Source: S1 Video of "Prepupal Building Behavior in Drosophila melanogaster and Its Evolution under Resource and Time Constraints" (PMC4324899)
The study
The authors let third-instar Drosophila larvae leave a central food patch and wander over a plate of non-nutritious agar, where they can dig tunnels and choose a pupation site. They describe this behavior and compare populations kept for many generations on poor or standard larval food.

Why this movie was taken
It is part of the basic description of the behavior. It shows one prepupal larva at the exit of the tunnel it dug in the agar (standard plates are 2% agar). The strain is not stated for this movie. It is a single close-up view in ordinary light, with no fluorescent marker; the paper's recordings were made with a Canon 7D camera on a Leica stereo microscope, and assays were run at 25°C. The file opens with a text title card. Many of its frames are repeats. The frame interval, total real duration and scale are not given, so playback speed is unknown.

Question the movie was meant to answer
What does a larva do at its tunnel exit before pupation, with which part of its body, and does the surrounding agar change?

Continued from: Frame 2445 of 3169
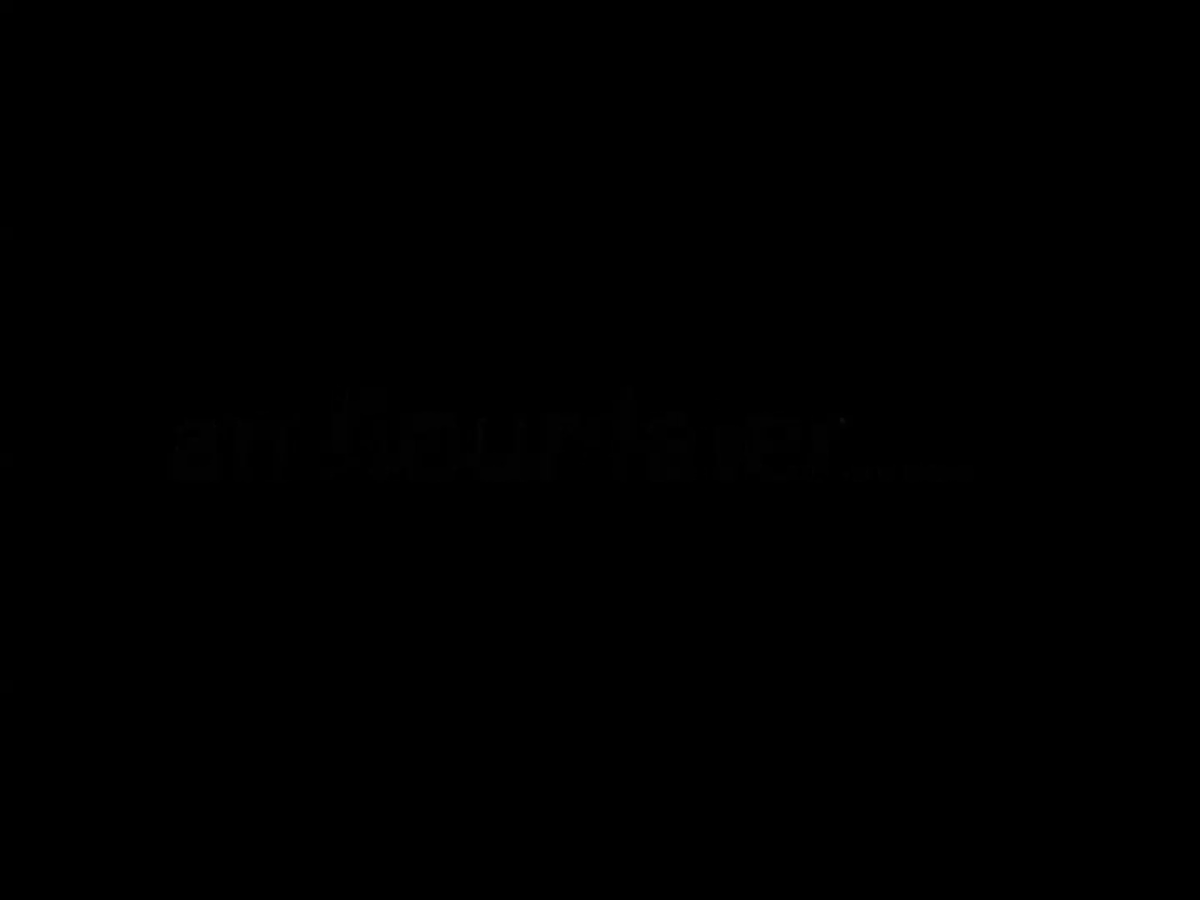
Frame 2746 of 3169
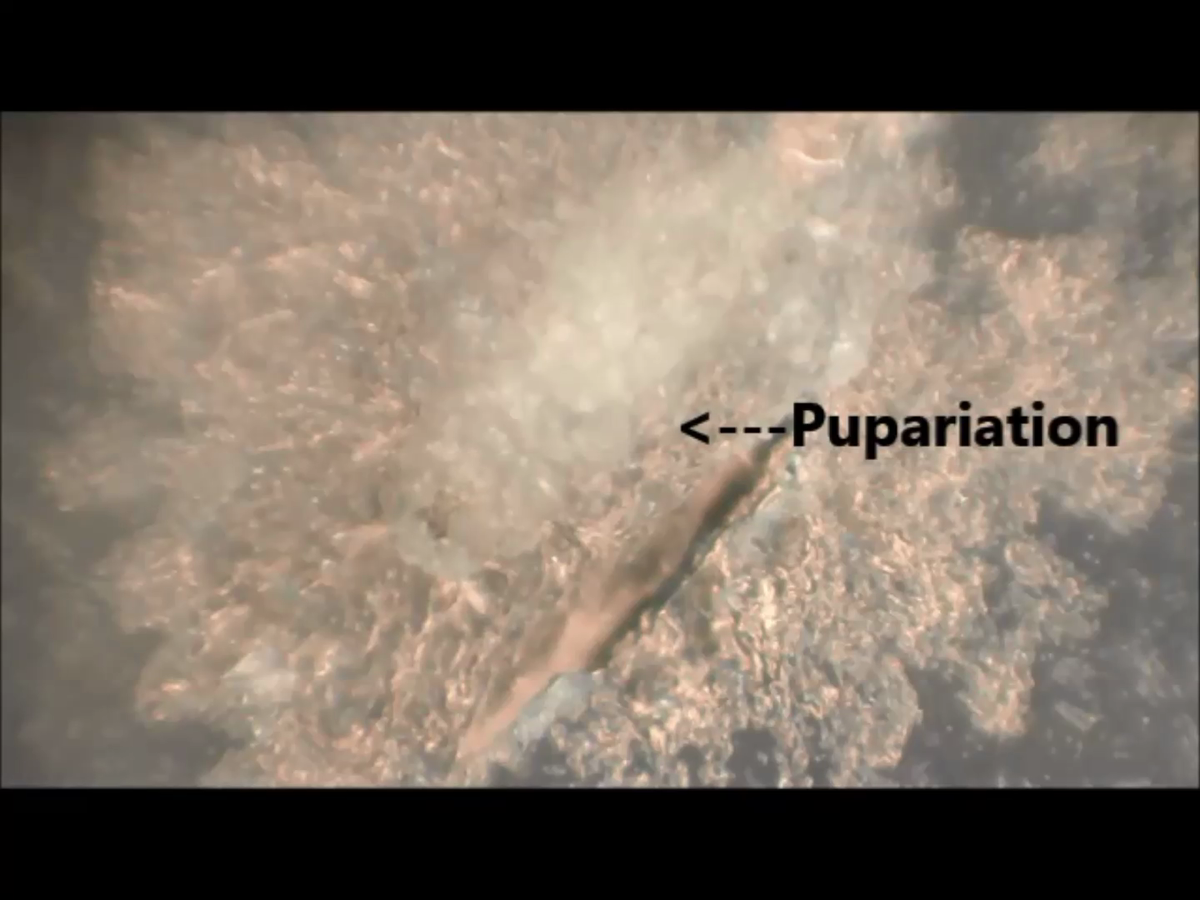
The larva has stopped making long reaches, but its mouthparts still work. Its trunk keeps a short, broad outline while the small brownish mouthparts draw back and push out again about five times, over roughly an eighth of the trunk's length, less than a third of the earlier head excursions. The pauses grow longer, and the last protrusion is held. The authors' label "Pupariation" fits this quieting. In other work, locomotion falls about an hour before the pupariation motor program, whose contractions then shorten the body and irreversibly retract the front segments, before glue is expelled and the case hardens (PMC8184853). Mouthparts that can still be pushed out suggest that this retraction has not happened yet. The body is still pale, and no everted spiracles or glue can be recognised.

The mouthparts move inside a pale, translucent, lobed rim that stays in place, probably wet paste around the head, and the trunk's margins are blurred; both support embedding. The rough agar keeps the same scalloped outer limit as before the hour, so little new ground was scraped. Closer in, the end of the slit nearest the tunnel is slightly longer and the bright facet beside it has gone, so the gel did change there, perhaps under the moving body.

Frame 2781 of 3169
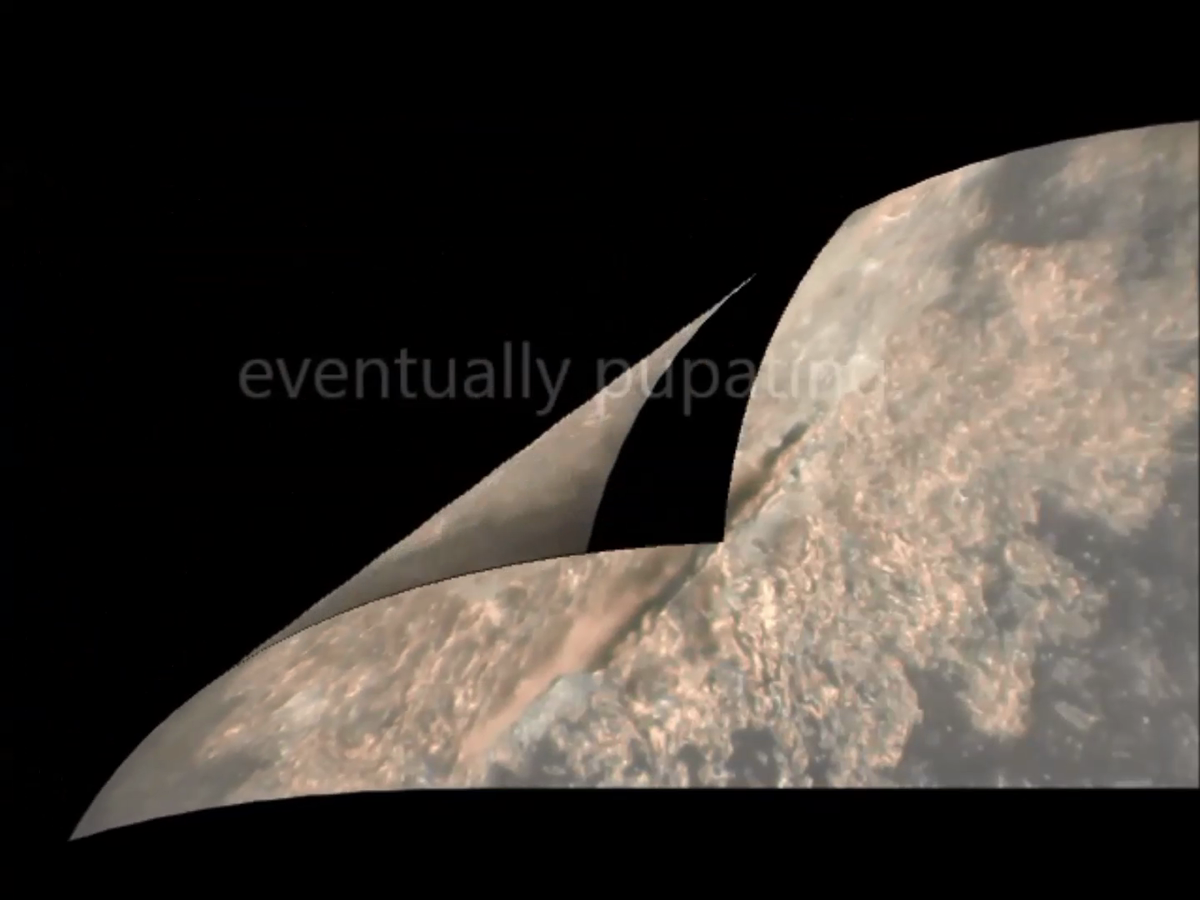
The larva is almost still for as long as it can be seen: its short, pale trunk keeps its outline, and the mouthparts stay protruded and shift or tilt only slightly, with no further retraction. This fits the quieting expected as pupariation approaches. However, the view is brief, so a longer pause between mouthpart movements is equally possible. Since the front segments have not been drawn in for good, the case has probably not yet been shaped. The surrounding paste and rough agar do not change, and the body disappears only because the scene is peeled away, not because the larva retreats.

The authors' emerging card, "eventually pupating", announces a later stage. In other work, pupariation turns the larval cuticle into a hard, tanned case, while pupation proper, marked by head eversion inside that case, follows about 12 hours later at 25°C. Neither tanning nor head eversion is visible here. A brown, barrel-shaped case with everted anterior spiracles would confirm pupariation in the next view.

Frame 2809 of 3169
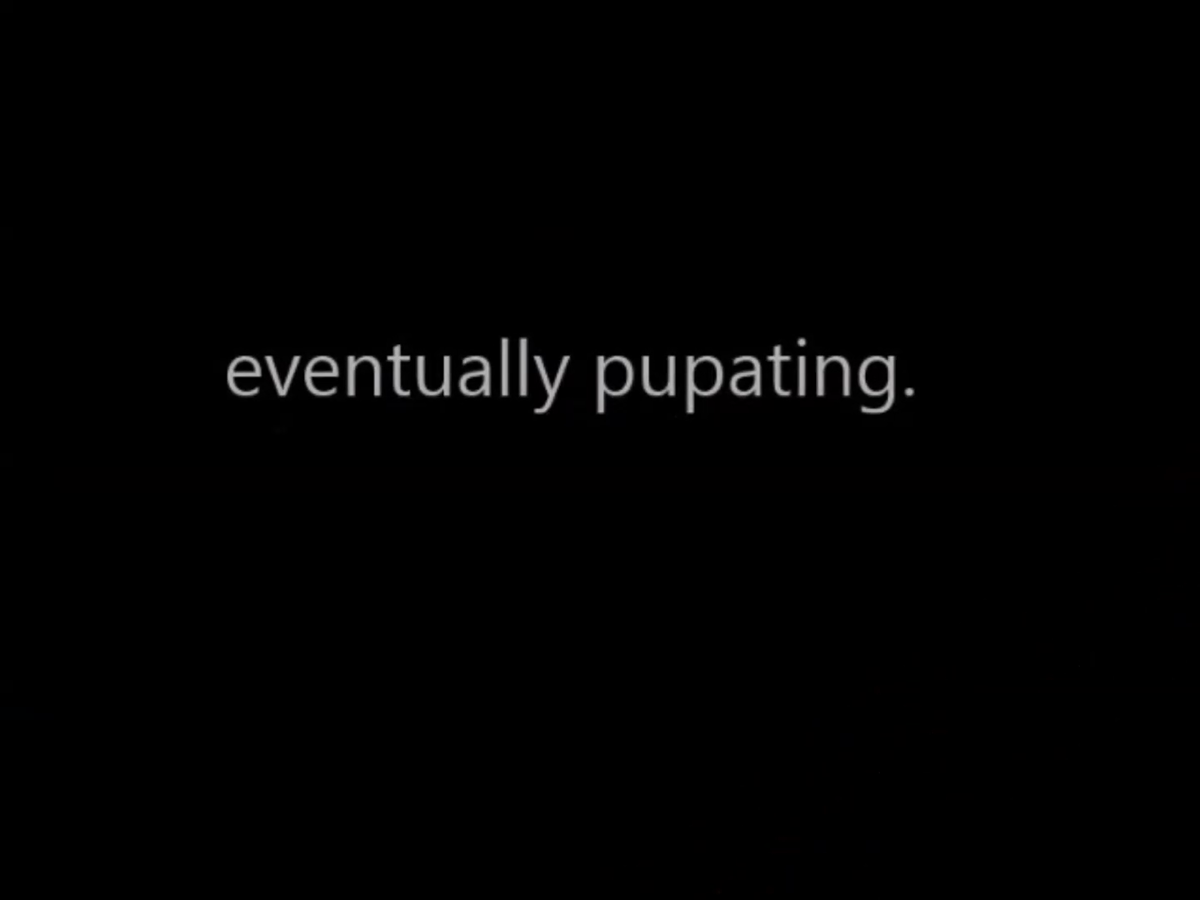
The larva is out of sight for this interval, so its progress toward the pupa cannot be followed. The last visible strip of agar beyond its head keeps the same rough, scalloped border against smooth gel until the scene is peeled away, which shows no further scraping there but covers too short a time to prove that digging has ended.

The authors' card, "eventually pupating.", reports the outcome without saying how long it took, and it may use "pupating" loosely for puparium formation. If the scene returns, the animal's position will matter as well as its stage. Once glued and hardened, a puparium cannot move, so a case lying within the rough patch with its head end toward the opening would suggest that the larva settled where it had worked. That would fit preparation of an exit for the adult, although it would not prove that the scraping helps emergence.

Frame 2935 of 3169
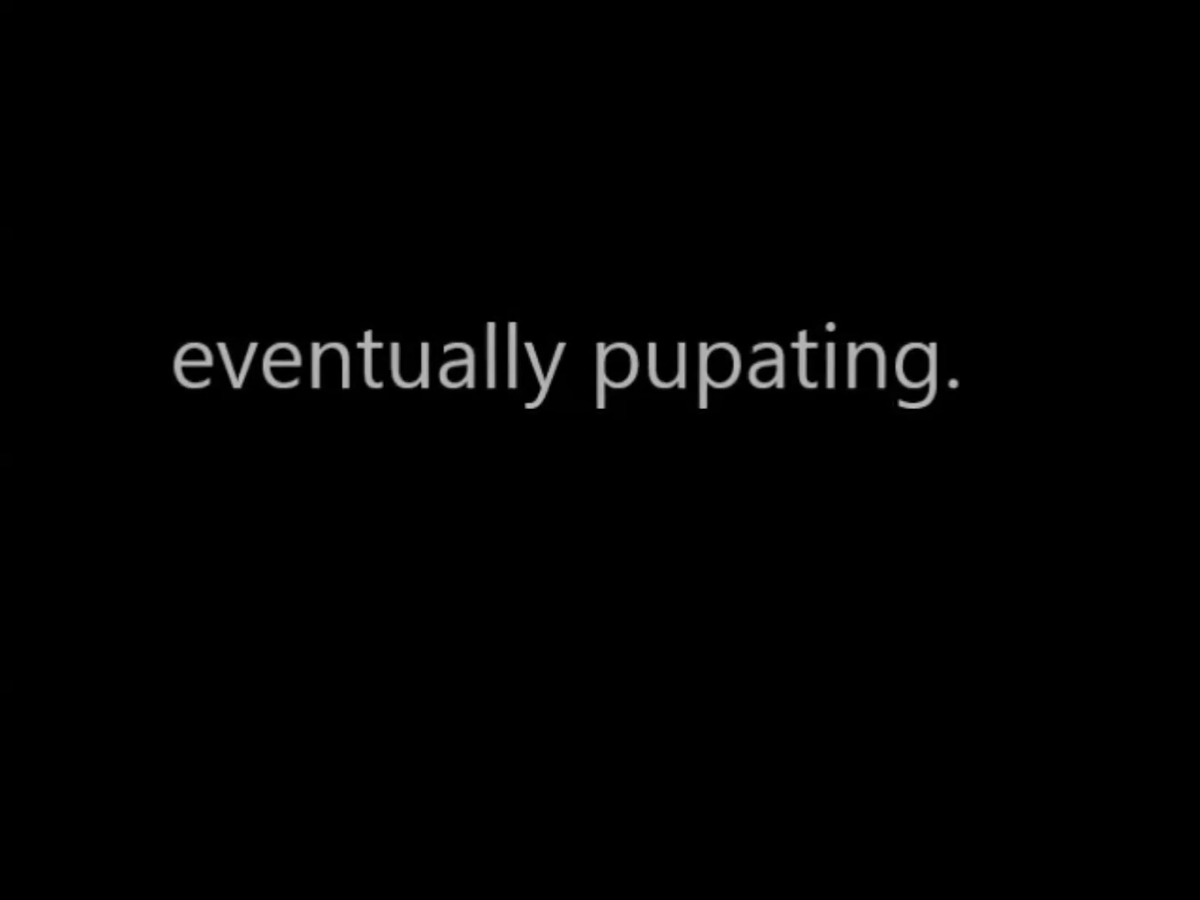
The larva stays out of sight, so no step toward the pupa can be seen: only the authors' card, "eventually pupating.", is shown, and it is beginning to fade. The movie's own evidence still stops at a short, pale, quiet larva lying in paste within the rough agar. That it later pupated is the authors' report.

If the scene returns, the colour of the case could give a rough clock for the unseen gap. In other work, the newly formed puparium stays white for less than about an hour before phenolic cross-linking of the larval cuticle turns it tan and then brown. A white, still case would therefore suggest a short gap, and a brown one a longer gap. Paste lying over the case could mask this colour, but would itself support embedding.

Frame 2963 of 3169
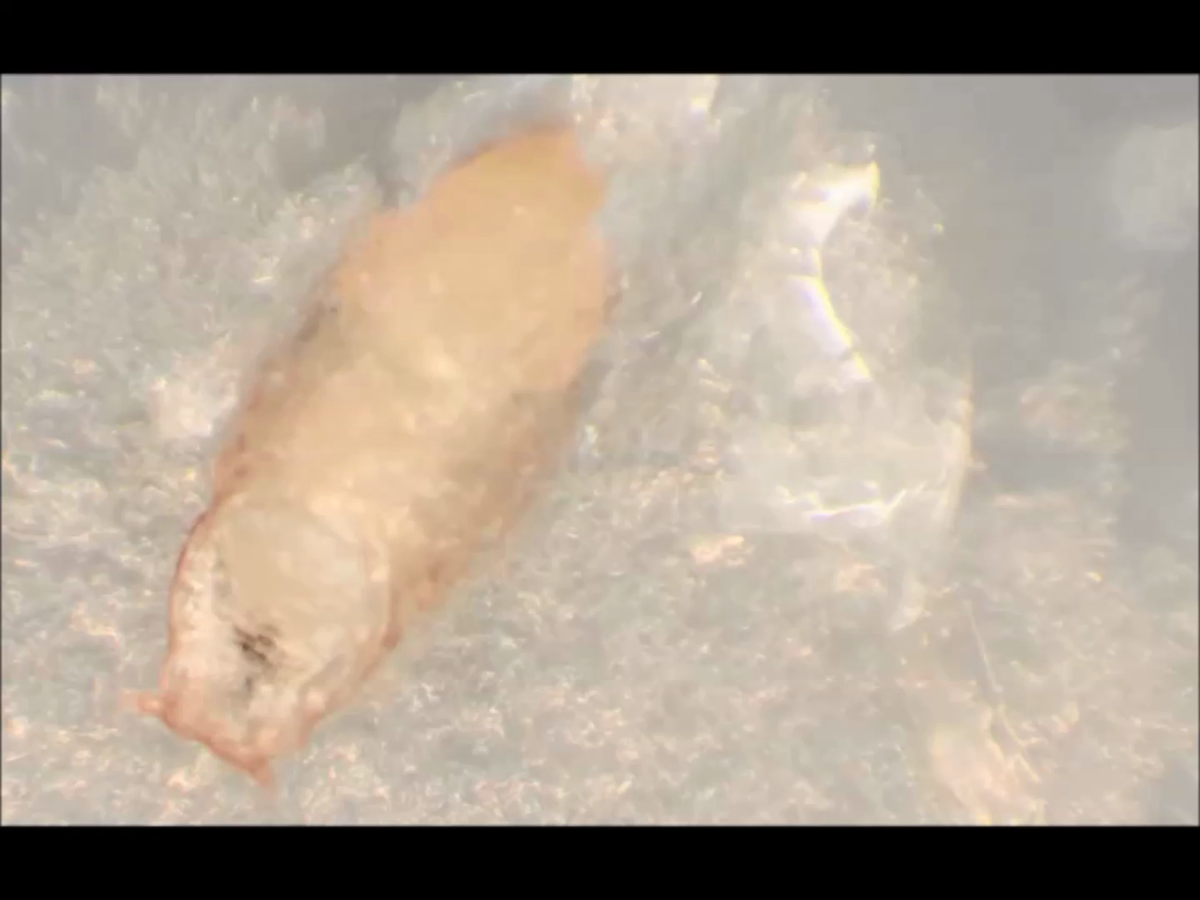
The animal has completed pupariation during the unseen gap, if this is the same one, as the authors' card implies: it returns as a tanned, barrel-shaped case, its larval cuticle probably hardened by phenolic cross-linking. Two short projections at the front corners fit everted anterior spiracles, and the small dark structure between and behind them is probably the discarded larval mouth hooks and pharyngeal plates, which mark the head end. Lying well inside the case, they fit the retraction of the front segments that comes before hardening in other work (PMC8184853).

Behind this remnant, a rounded, pale front lies inside the case, with a clearer space ahead of it. This suggests that the pupa has drawn away from the larval cuticle and everted its head, so "pupating" may be literally correct. In other work head eversion comes about 12 hours after pupariation at 25°C, implying a gap of many hours. No eye pigment is recognisable, so the pupa is probably still young.

The case lies among rough, granular agar with its blurred flanks partly sunk in it, which supports embedding where larvae scrape. Neither the slit nor a tunnel mouth can be recognised beside it, so whether its head faces away from the tunnel, as would suit adult escape, cannot be confirmed.

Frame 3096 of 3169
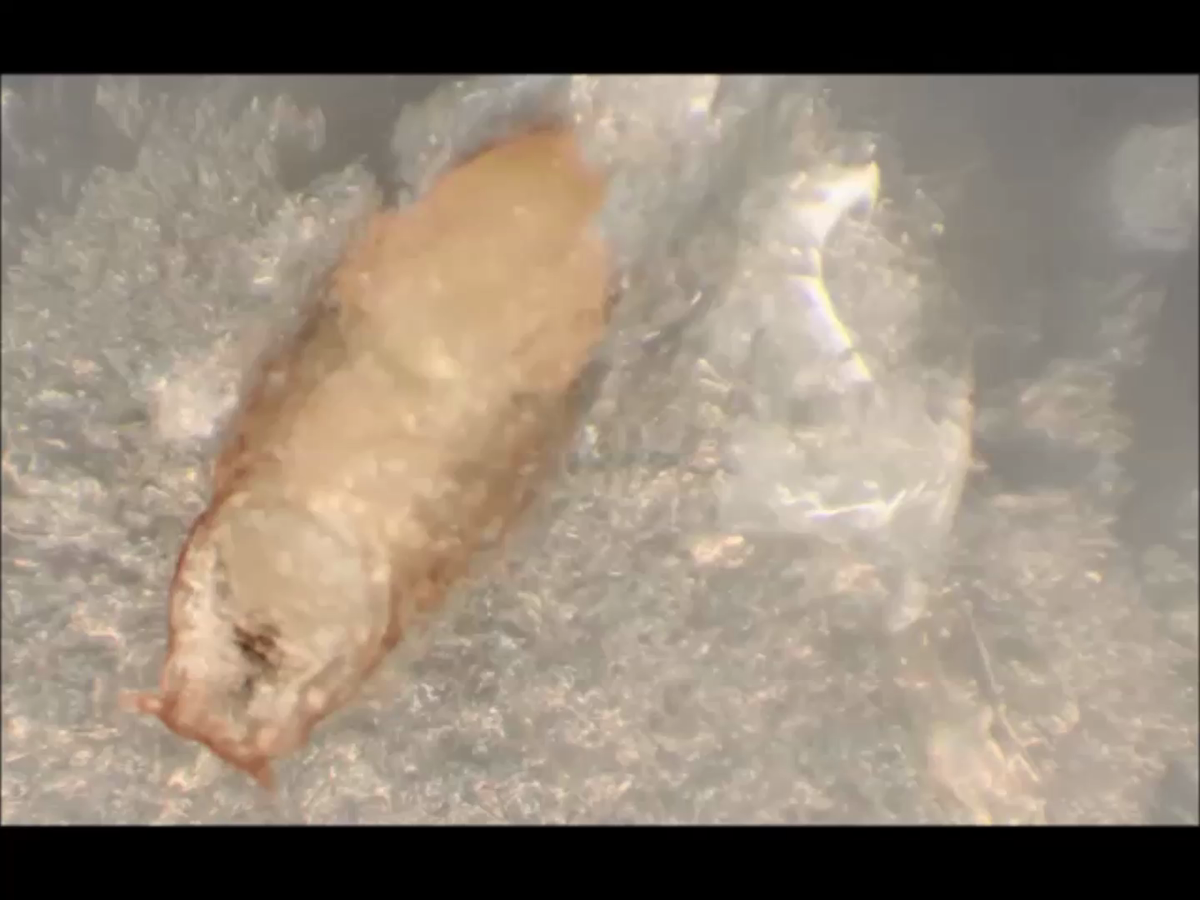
The animal stays motionless inside its hardened case. Neither the rounded pale front, the larval mouthpart remnant nor the two anterior projections shifts, and no new pigment appears; the browner look comes only from the fade-in. Immobility is expected once the larval cuticle has tanned and is stuck in place, but this may be a still photograph, so it cannot show whether heartbeat or other internal movement continues.

The remnant lies just ahead of the pale front, as expected if the mouthparts were shed at head eversion. A gas space or refraction by the case could also outline that front, so pupation proper remains probable, not proven.

The agar stays granular beside the case and smooth beyond, and no digging continues. The rough material around the flanks still fits embedding.

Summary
A late third-instar larva works agar from an anchored position: trunk muscles act on hemolymph to extend and retract the front segments, while mouthpart muscles move the hooks. From frames 205 to 2257, marked 4x in the movie, it reached, swung and pulled back its head repeatedly while its rear stayed near the presumed tunnel. The longest reaches came around frames 553–571 and 1159–1213, and shorter strokes beside the labelled "mushy paste" by frame 1892.

After the card "an hour later", long reaches had ceased, but the work had not. Under a short, blurred trunk the mouthparts drew back and pushed out about five times (frames 2449–2689) over roughly an eighth of the trunk's length, then stayed protruded with only small shifts to 2773, under the label "Pupariation". After another, unspecified gap, frames 2963–3096 show a tanned case with anterior spiracles, lying among granular agar. Its retracted pale front and shed mouthparts suggest a pupa with everted head, probably many hours later. That it is the same animal rests on the authors' card.

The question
The movie answers this partly. It clearly shows the larva using its head end, with visible mouthparts, in repeated reach-and-retract strokes (frames 205–2257, especially 553–1213). Scraping is a well-supported reading, but hook contact with the gel is not resolved.

Agar change is less certain. The rough patch and paste were already present, and when scenes are aligned their outer limit is the same before and after the hour. The apparent clearing of the slit's middle after frame 1399 is a focus change. Two local changes remain: a glassy patch, probably displaced paste or fluid, appears beside the head on extensions at 2071–2089 and 2197–2245 and is absent between them; and after the hour the slit's end is slightly longer and has lost its bright facet. The cause of the second was not filmed. The mouthparts working inside a translucent rim at 2449–2773 and the sunken flanks at 2963–3096 support embedding. The tunnel itself, paste transport and any benefit for emergence are not shown.

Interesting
1. Mouthparts kept cycling after long reaches had stopped, with longer pauses, and were still protruded when last seen. In other work locomotion falls about an hour before the pupariation motor program, whose contractions then retract the front segments for good (PMC8184853). The larva may therefore have been filmed in that earlier quiet phase, using it to finish packing paste around its head. Confidence is moderate for the stage, low for the function. Continuous filming with muscle calcium imaging could test the order.

2. The rough patch kept its outer limit while strokes became shorter near the body. The larva may first clear a broad area, then rework its inner agar into paste. Confidence is moderate for the stable limit, low for a two-phase program. Filming from first emergence, with beads in the agar and tracked mouth hooks, could test this and reveal paste transport.

3. The case's flanks look sunk in granular agar, but the anterior spiracles and front remain exposed (frames 2963–3096). Embedding may hold the case while leaving air access and the adult's exit open. Confidence is moderate for the position, low for function. Burying or freeing cases experimentally, then measuring survival, water loss and emergence, would test it.

